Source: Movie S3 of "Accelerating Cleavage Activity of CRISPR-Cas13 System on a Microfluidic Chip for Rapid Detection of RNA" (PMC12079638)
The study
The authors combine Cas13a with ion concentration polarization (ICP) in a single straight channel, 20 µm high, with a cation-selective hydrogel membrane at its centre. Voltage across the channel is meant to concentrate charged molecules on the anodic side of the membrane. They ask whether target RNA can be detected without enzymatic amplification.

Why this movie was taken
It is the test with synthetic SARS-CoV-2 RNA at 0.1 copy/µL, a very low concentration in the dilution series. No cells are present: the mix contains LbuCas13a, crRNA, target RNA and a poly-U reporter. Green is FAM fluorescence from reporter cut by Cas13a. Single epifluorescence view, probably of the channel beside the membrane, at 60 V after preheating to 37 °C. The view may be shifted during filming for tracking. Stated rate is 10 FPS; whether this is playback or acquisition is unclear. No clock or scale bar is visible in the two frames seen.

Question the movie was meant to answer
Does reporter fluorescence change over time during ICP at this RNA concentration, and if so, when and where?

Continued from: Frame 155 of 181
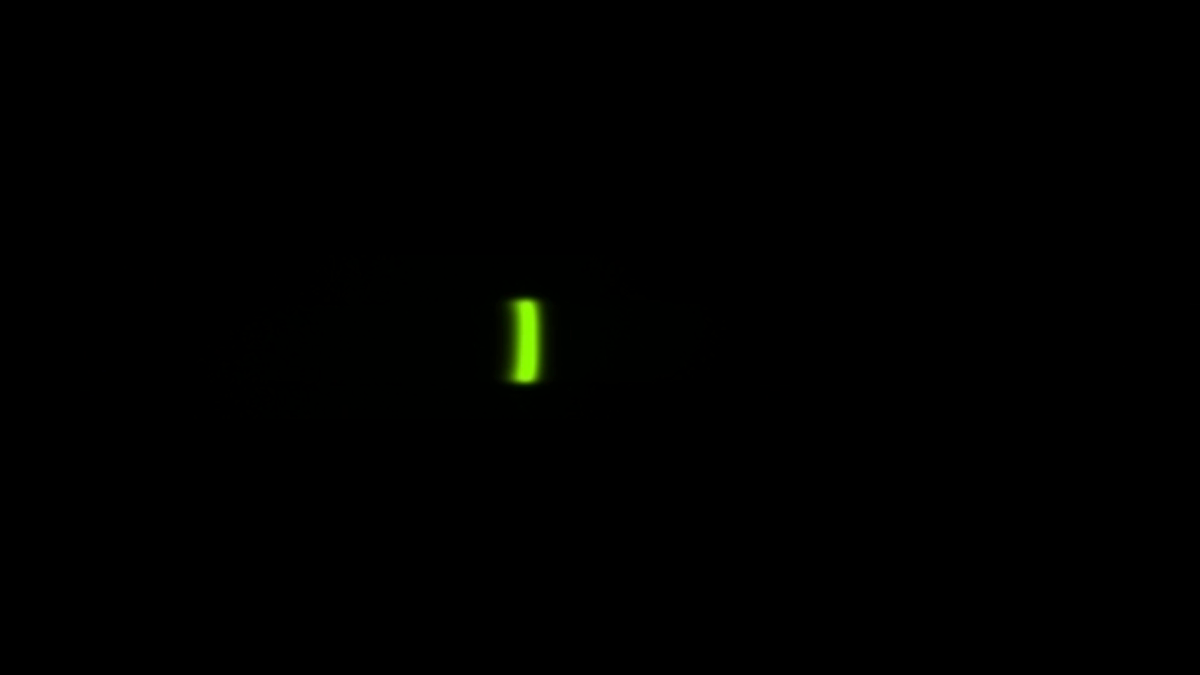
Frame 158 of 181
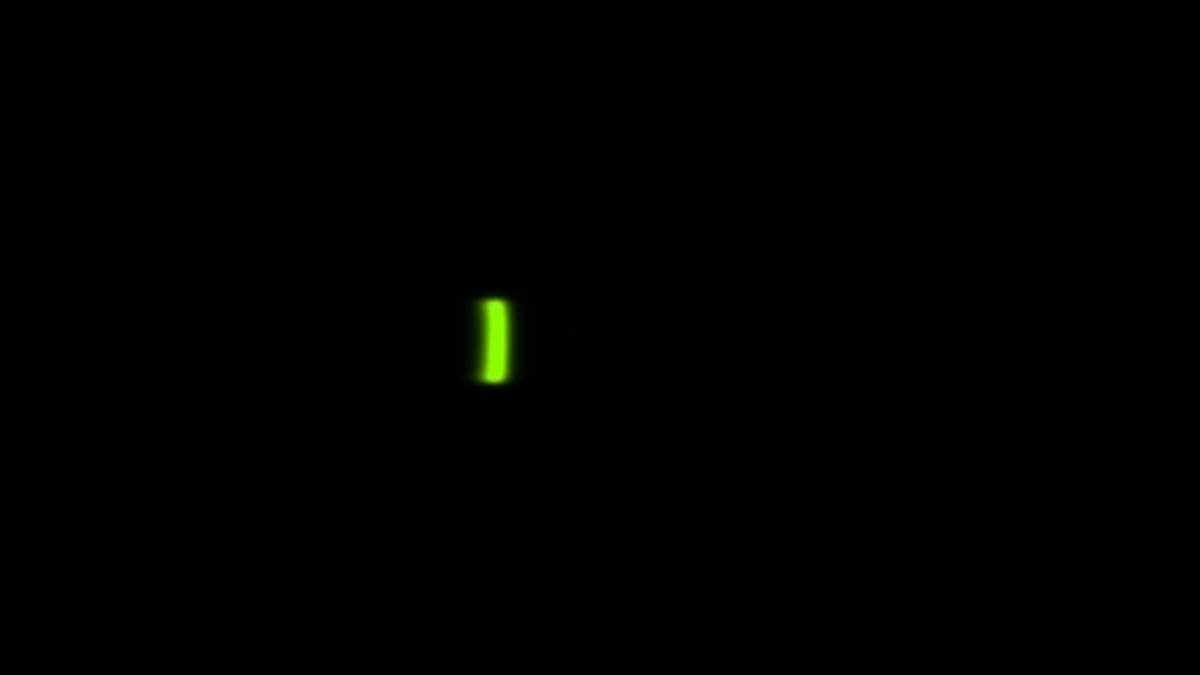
The stacked FAM-bearing molecules travel on as one focused plug, covering a little over a third of a channel width at the same even pace. The plug has now moved about one and a quarter widths since the view stopped following it. The wall edges point along this motion, so the plug leads at the walls, whereas early in the run it trailed there. Electroosmosis at the walls probably no longer drags the stack toward the membrane faster than the mid-channel flow does, perhaps because the concentrated plug alters the local field.

The total signal climbs by another 4% or so, rising in every frame, with a slight widening of the bright core. The plug is still approaching the brighter middle of the field, so part of this is positional. Compared with its previous pass through this position, about twenty frames ago, it is about a quarter brighter, so accumulation is real over that longer span. Electromigration and flow keep the anions confined against diffusion, and the dark solution around them shows no visible leak. Cas13a cleavage and stacking still cannot be told apart.

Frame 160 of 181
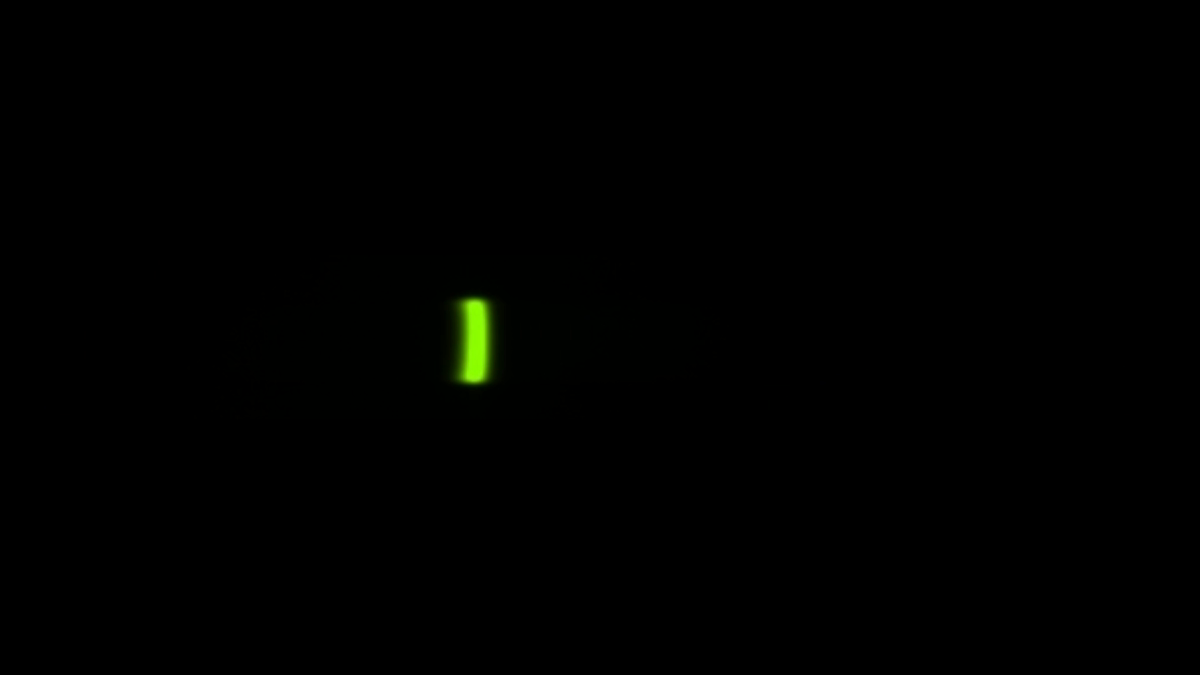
The front carries the plug another quarter of a channel width in two near-equal steps, at the same pace as before and in its original direction. Nothing in its shape changes: the wall edges still lead the core slightly, so wall flow, mid-channel flow and electromigration probably keep the same balance.

The total signal creeps up by nearly 3%. Two frames of travel toward the middle of the field could account for much of that, but the plug is now about a third brighter than when it last crossed this position. FAM has therefore built up in the stack since then, and the saturated core means the real difference is larger.

The flanks stay tight against dark solution, so the anions remain confined with no visible leakage. The continuing gain fits slow Cas13a cleavage inside the plug or further stacking of FAM-bearing molecules, and these frames cannot choose between them.

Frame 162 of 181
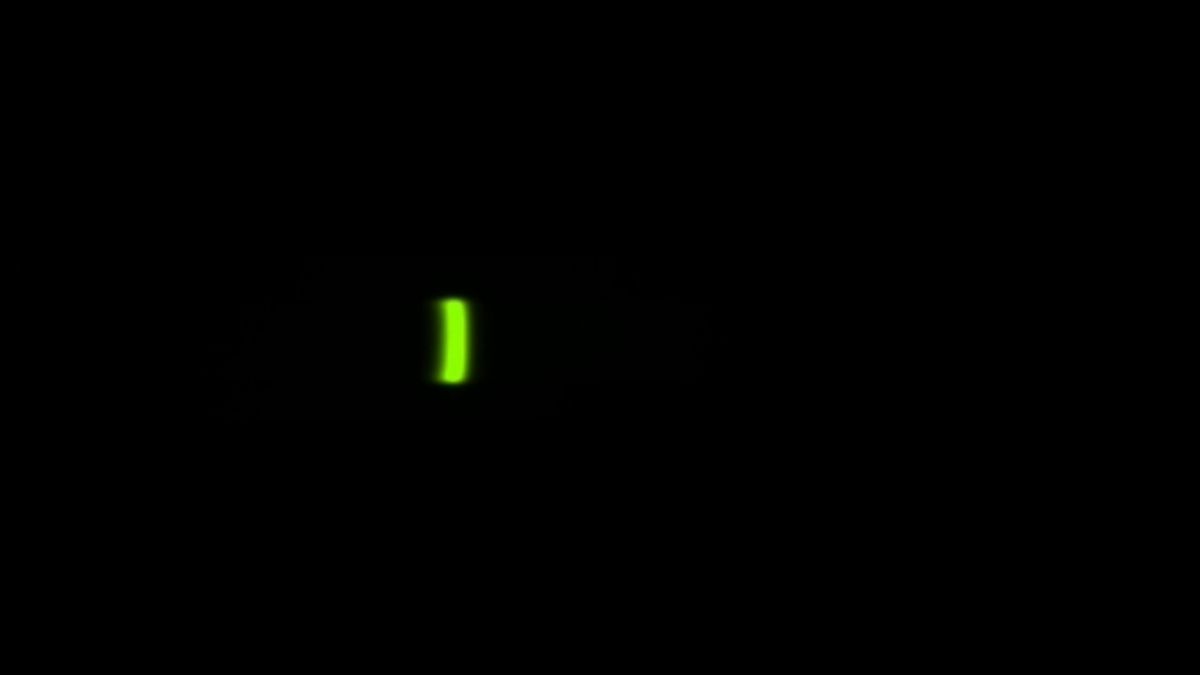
The FAM-bearing anions advance as the same focused plug, another quarter of a channel width in two similar steps. Since the view stopped following it, the plug has moved about one and three quarter widths without stretching or breaking up. A front that keeps pace with its own stack over such a distance is still refocusing it against diffusion. The wall edges lead the core slightly, as before.

The total signal rises by another 2 to 3%, continuing an unbroken frame-by-frame climb. Position explains an unknown part, because the plug is still nearing the brightest region. Yet at this position it is over 40% brighter than on its earlier pass, so FAM has accumulated in between. No FAM visibly escapes into the surrounding solution. Whether the added FAM was released by Cas13a or simply swept in as leaky or already cut reporter remains open.

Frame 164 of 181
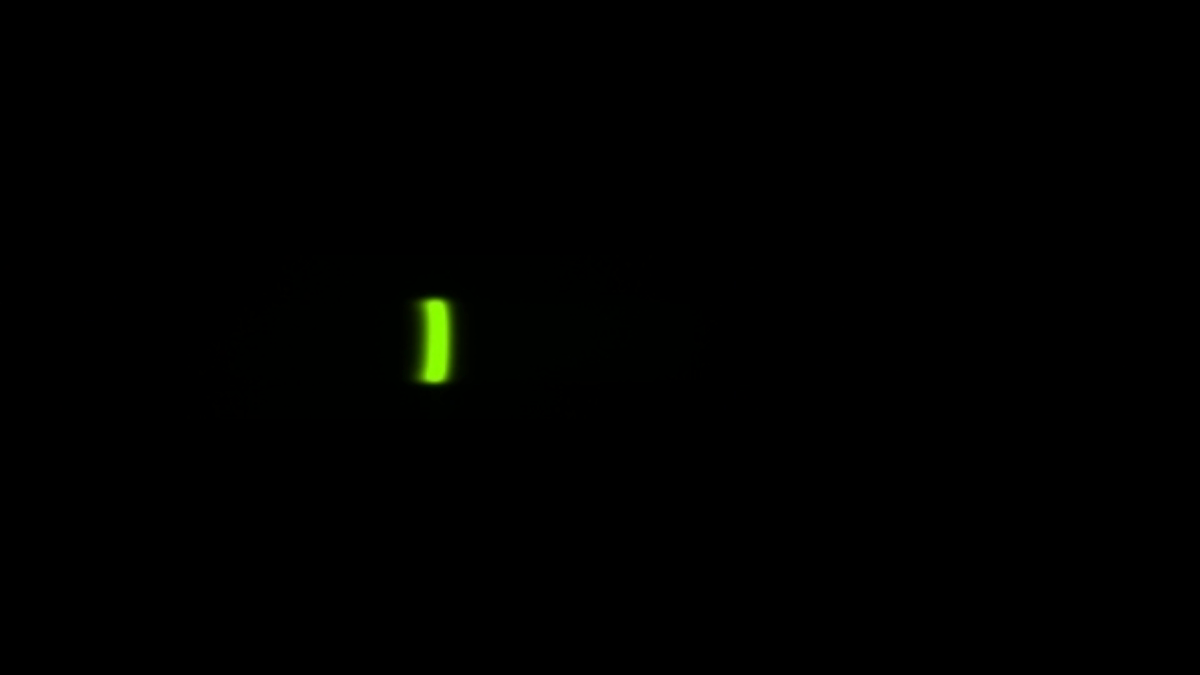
The plug keeps advancing as one compact stack, adding just over a fifth of a channel width for about two widths since the view stopped following it. This step is slightly shorter than the last ones, but the difference is within frame-to-frame variation, so it does not yet show that transport is slowing. The wall edges still lead the core, so wall flow and electromigration probably keep the same balance.

The total signal rises by a further 1 to 2%, a smaller step than before. The smaller gain may mean that accumulation is easing, that the plug has reached the evenly lit middle of the field, or that more of its core has saturated. At this position it is still about half again as bright as on its earlier pass, so the FAM gathered since then is being retained. The solution on both sides stays dark, and the source of the signal, Cas13a cleavage or stacking, remains open.

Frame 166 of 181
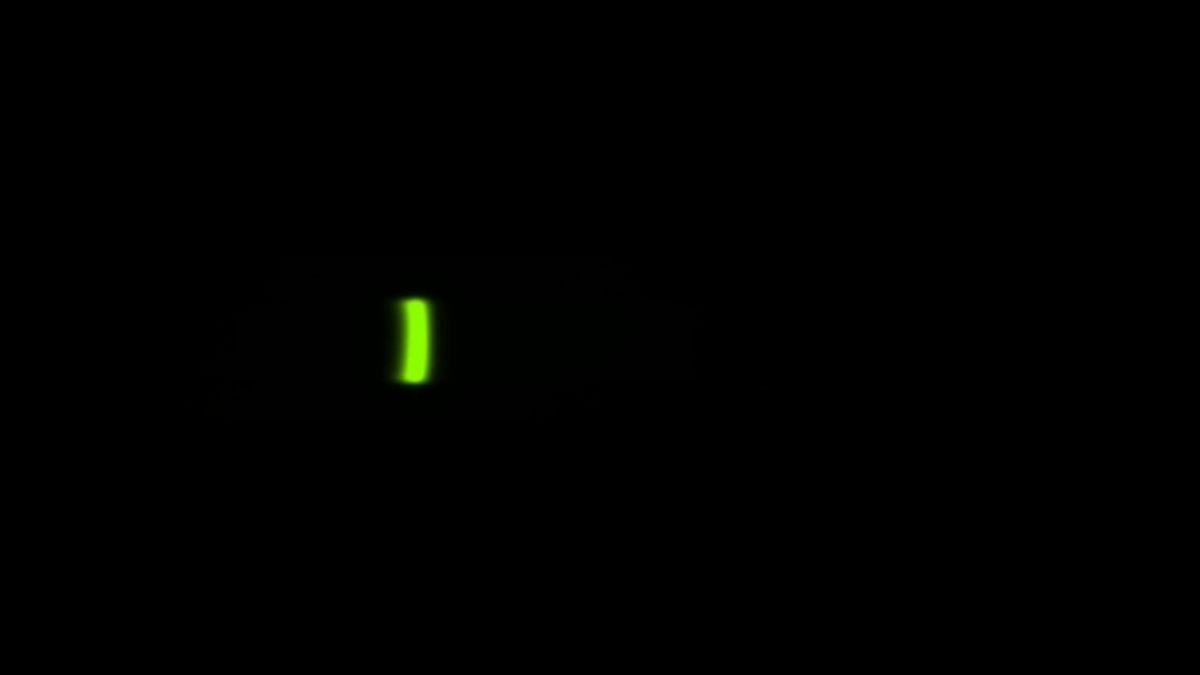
The FAM-bearing anions advance as one compact plug, another quarter of a channel width, for about two and a quarter since the view stopped following it. Its first step is about as short as the last one before it and the second is longer, so the slight shortening noted earlier did not persist. It was probably uneven frame timing, although a small fluctuation in flow could look the same.

The reversed bow, with wall edges leading, keeps its shape through both steps, so electroosmotic flow and electromigration probably remain in balance. The total signal edges up by between 1 and 2%. The core and flanks keep their widths within frame-to-frame variation, so the anions stay confined. The plug is now over 60% brighter than on its earlier pass through this position, although the saturated core hides part of the change. The source of that FAM, cleavage or stacking, stays open.

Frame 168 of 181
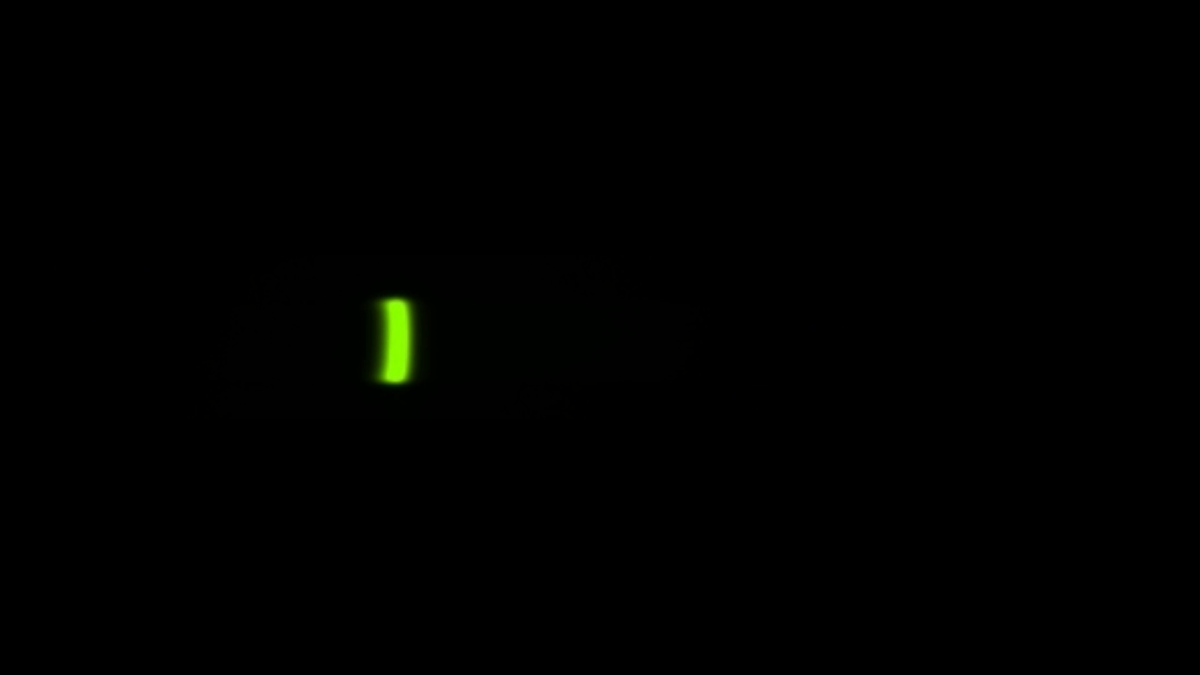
The front carries the stacked anions forward by just under a quarter of a channel width in two near-equal steps, for about two and a half since the view stopped following them. Over that distance the plug has kept its reversed bow, with the wall edges leading. Electroosmotic flow and electromigration therefore still shape it as they have since the bow turned over, and not as they did during the early advance, when the wall tails trailed.

The total signal rises by a little over 1%, close to the smallest gain these frames can resolve, and the bright core keeps its width. The plug is now in the brightest part of the field, so position adds less to this rise than before, but saturation also hides more. Focusing continues to offset diffusion, and no FAM visibly escapes into the dark solution on either side. This interval adds nothing on whether target RNA produced the signal.

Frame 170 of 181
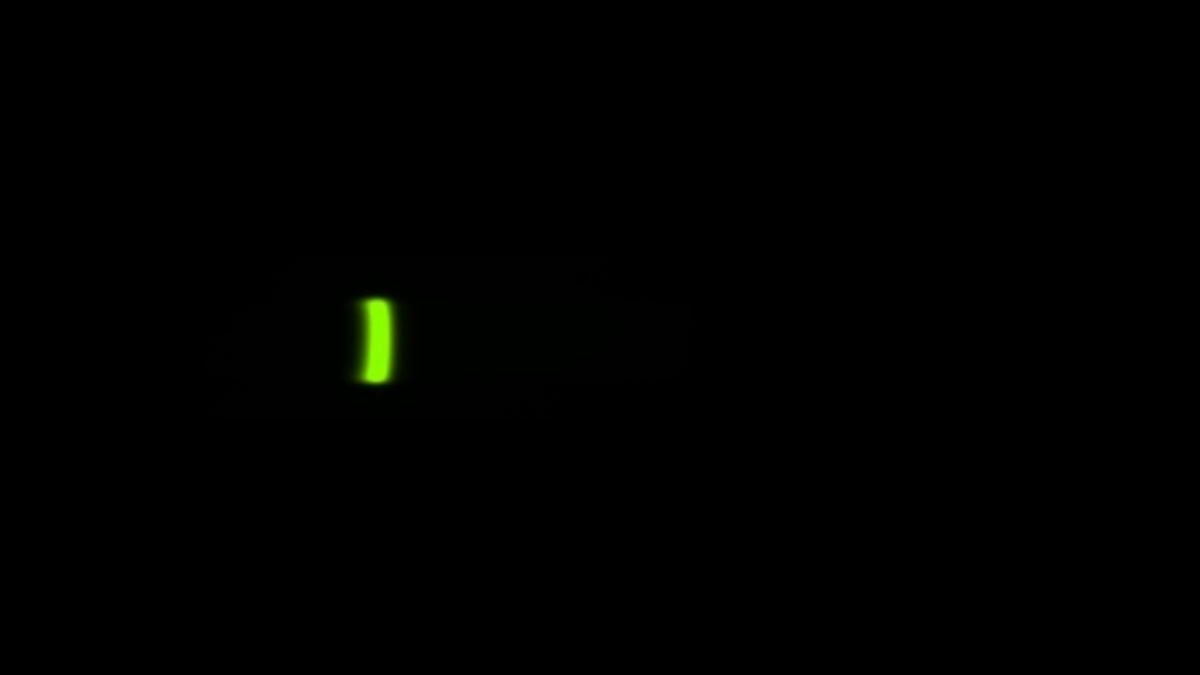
The plug advances as one focused stack by just under a quarter of a channel width, for about two and three quarters since the view stopped following it. The second step is shorter than the first, but similar unevenness has come and gone before. Averaged over the last several intervals, though, the pace is slightly lower than just after the view stopped. A gentle slowing is expected if the growing depletion zone takes more of the voltage and weakens the field driving the plug.

The wall edges still lead the core, so the flow pattern that turned the bow over persists. The total signal edges up by between 1 and 2%, and core width and flank softness vary only as much as between neighbouring frames. At this position the plug is about twice as bright as on its earlier pass, so the accumulated FAM is being held. The surrounding solution stays dark. Saturation still hides the true gain, leaving cleavage and stacking unresolved.

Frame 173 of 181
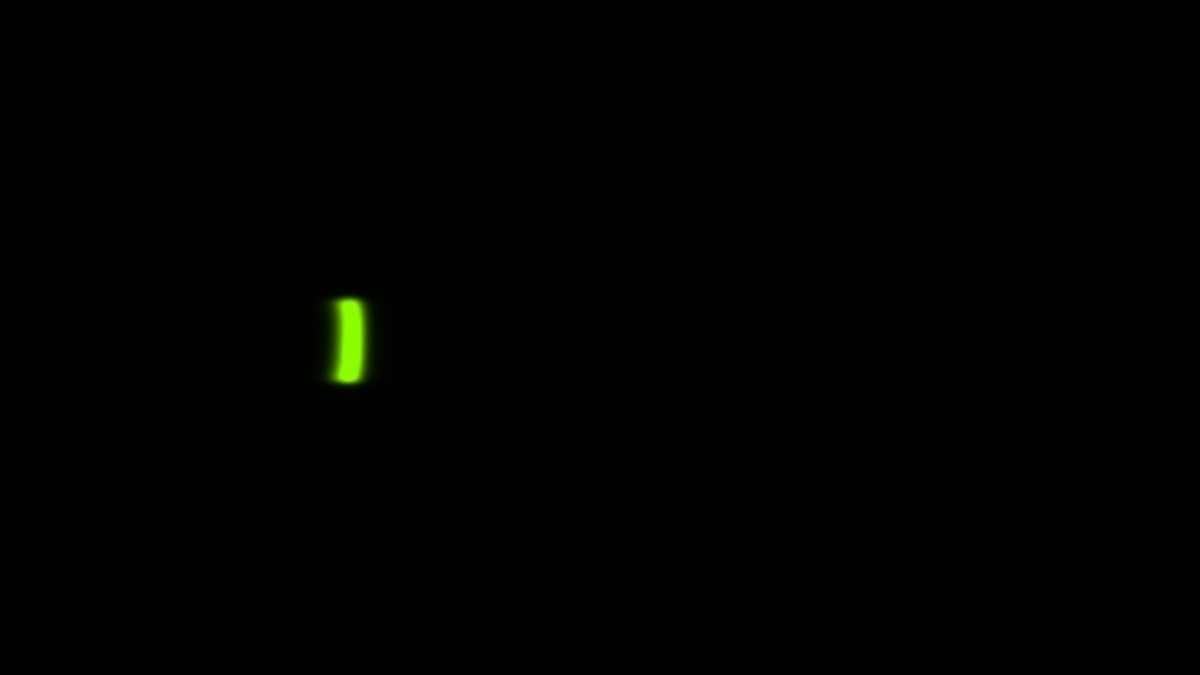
The FAM-bearing anions remain stacked in one focused plug, which advances about a third of a channel width, for about three widths since the view stopped following it. The three steps are near equal but slightly shorter than those just after the view stopped, roughly a tenth slower. The front is therefore probably still spreading away from the membrane while gradually losing drive.

The total signal rises by a little over 1%, although the plug is now leaving the part of the field where it was brightest on its first pass. Uneven light is a poor explanation here, so slow FAM accumulation probably continues, though the step is small. At this position the plug is more than twice as bright as on its earlier pass about fifty frames ago.

The reversed bow persists and the solution on both sides stays dark, so confinement still offsets diffusion. The saturated core hides the size of the gain. Cas13a cleavage and stacking of FAM-bearing molecules remain equally possible sources.

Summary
Under voltage, ICP builds an ion-depleted zone beside the cation-selective membrane and stacks anions at its edge. Target-activated LbuCas13a would cut poly-U reporter there. The 10 FPS is probably playback: the supplement places the sharp rise near 120 s, and it comes near frames 115–125, so one frame is about one second.

The channel is dark at frame 1; the faint fixed patch is a trapped object or device feature. A FAM-bearing plug becomes detectable near frame 20 and sweeps along the channel, bowed forward with long wall tails trailing into the depleted zone. The view follows it from about frame 90; patch motion proves this until about frame 117. Tracking almost certainly stops near frame 148, when the apparent motion flips in one frame by about the tracking speed. The plug therefore probably advances in one direction throughout, slowing to roughly half its peak speed.

The tails retract over frames 106–124, and FAM then rises strongly in a compact band whose core nears saturation by frame 140. The total signal keeps climbing more slowly, and the bright band widens.

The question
The movie answers it partly. FAM fluorescence increases during ICP, essentially only in the moving plug. It is weak to about frame 100, climbs steeply over frames 114–143, and more slowly afterwards. Field position distorts brightness, but matched positions confirm the gain: the core is about three times brighter at frame 124 than at frame 75, and total signal is over twice as high at frame 173 as at frame 125. Saturation makes the late gain an underestimate.

The movie does not show that target RNA caused the rise. Stacked leaky reporter could brighten the plug, and Cas13a assays also suffer background cleavage by unbound enzyme and contaminating nucleases (PMC13527167). The authors report a negligible no-target signal in the companion SARS-CoV-2 test, but no control appears in this movie.

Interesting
1. The wall edges trail the plug early but lead it slightly from about frame 130. Wall flow relative to the plug may have changed as the stack grew or the depletion zone lengthened. I am confident of the shape change but not the cause. Elsewhere, wall protrusions into the depletion zone mark slow-migrating protein, while DNA forms plug-like bands (PMC5739909), so the plug's composition could also have shifted. Inert charged dyes of different mobility, tracer beads and current recording would test these.

2. FAM rises most after the tails retract. In the companion SARS-CoV-2 movie the tails are gone about 20 frames before the steep rise, so gathering the tails is unlikely to be its main cause. A lag before fast cleavage, or steady stacking, would fit. Confidence is good for the sequence and low for the mechanism. Non-cleavable FAM-RNA, catalytically dead Cas13a and unsaturated exposures would separate these.

3. The plug ends brighter and wider here than in the companion movie, which has more target. Signal therefore does not follow target dose. At 0.1 copy/µL, one target is expected per 10 µL, probably far more than this channel holds. Either a rare target was delivered, or much of the signal is background or run-to-run variation in stacking. Replicates should give Poisson-like positives and negatives if single targets trigger the signal; uniform positives would suggest background.

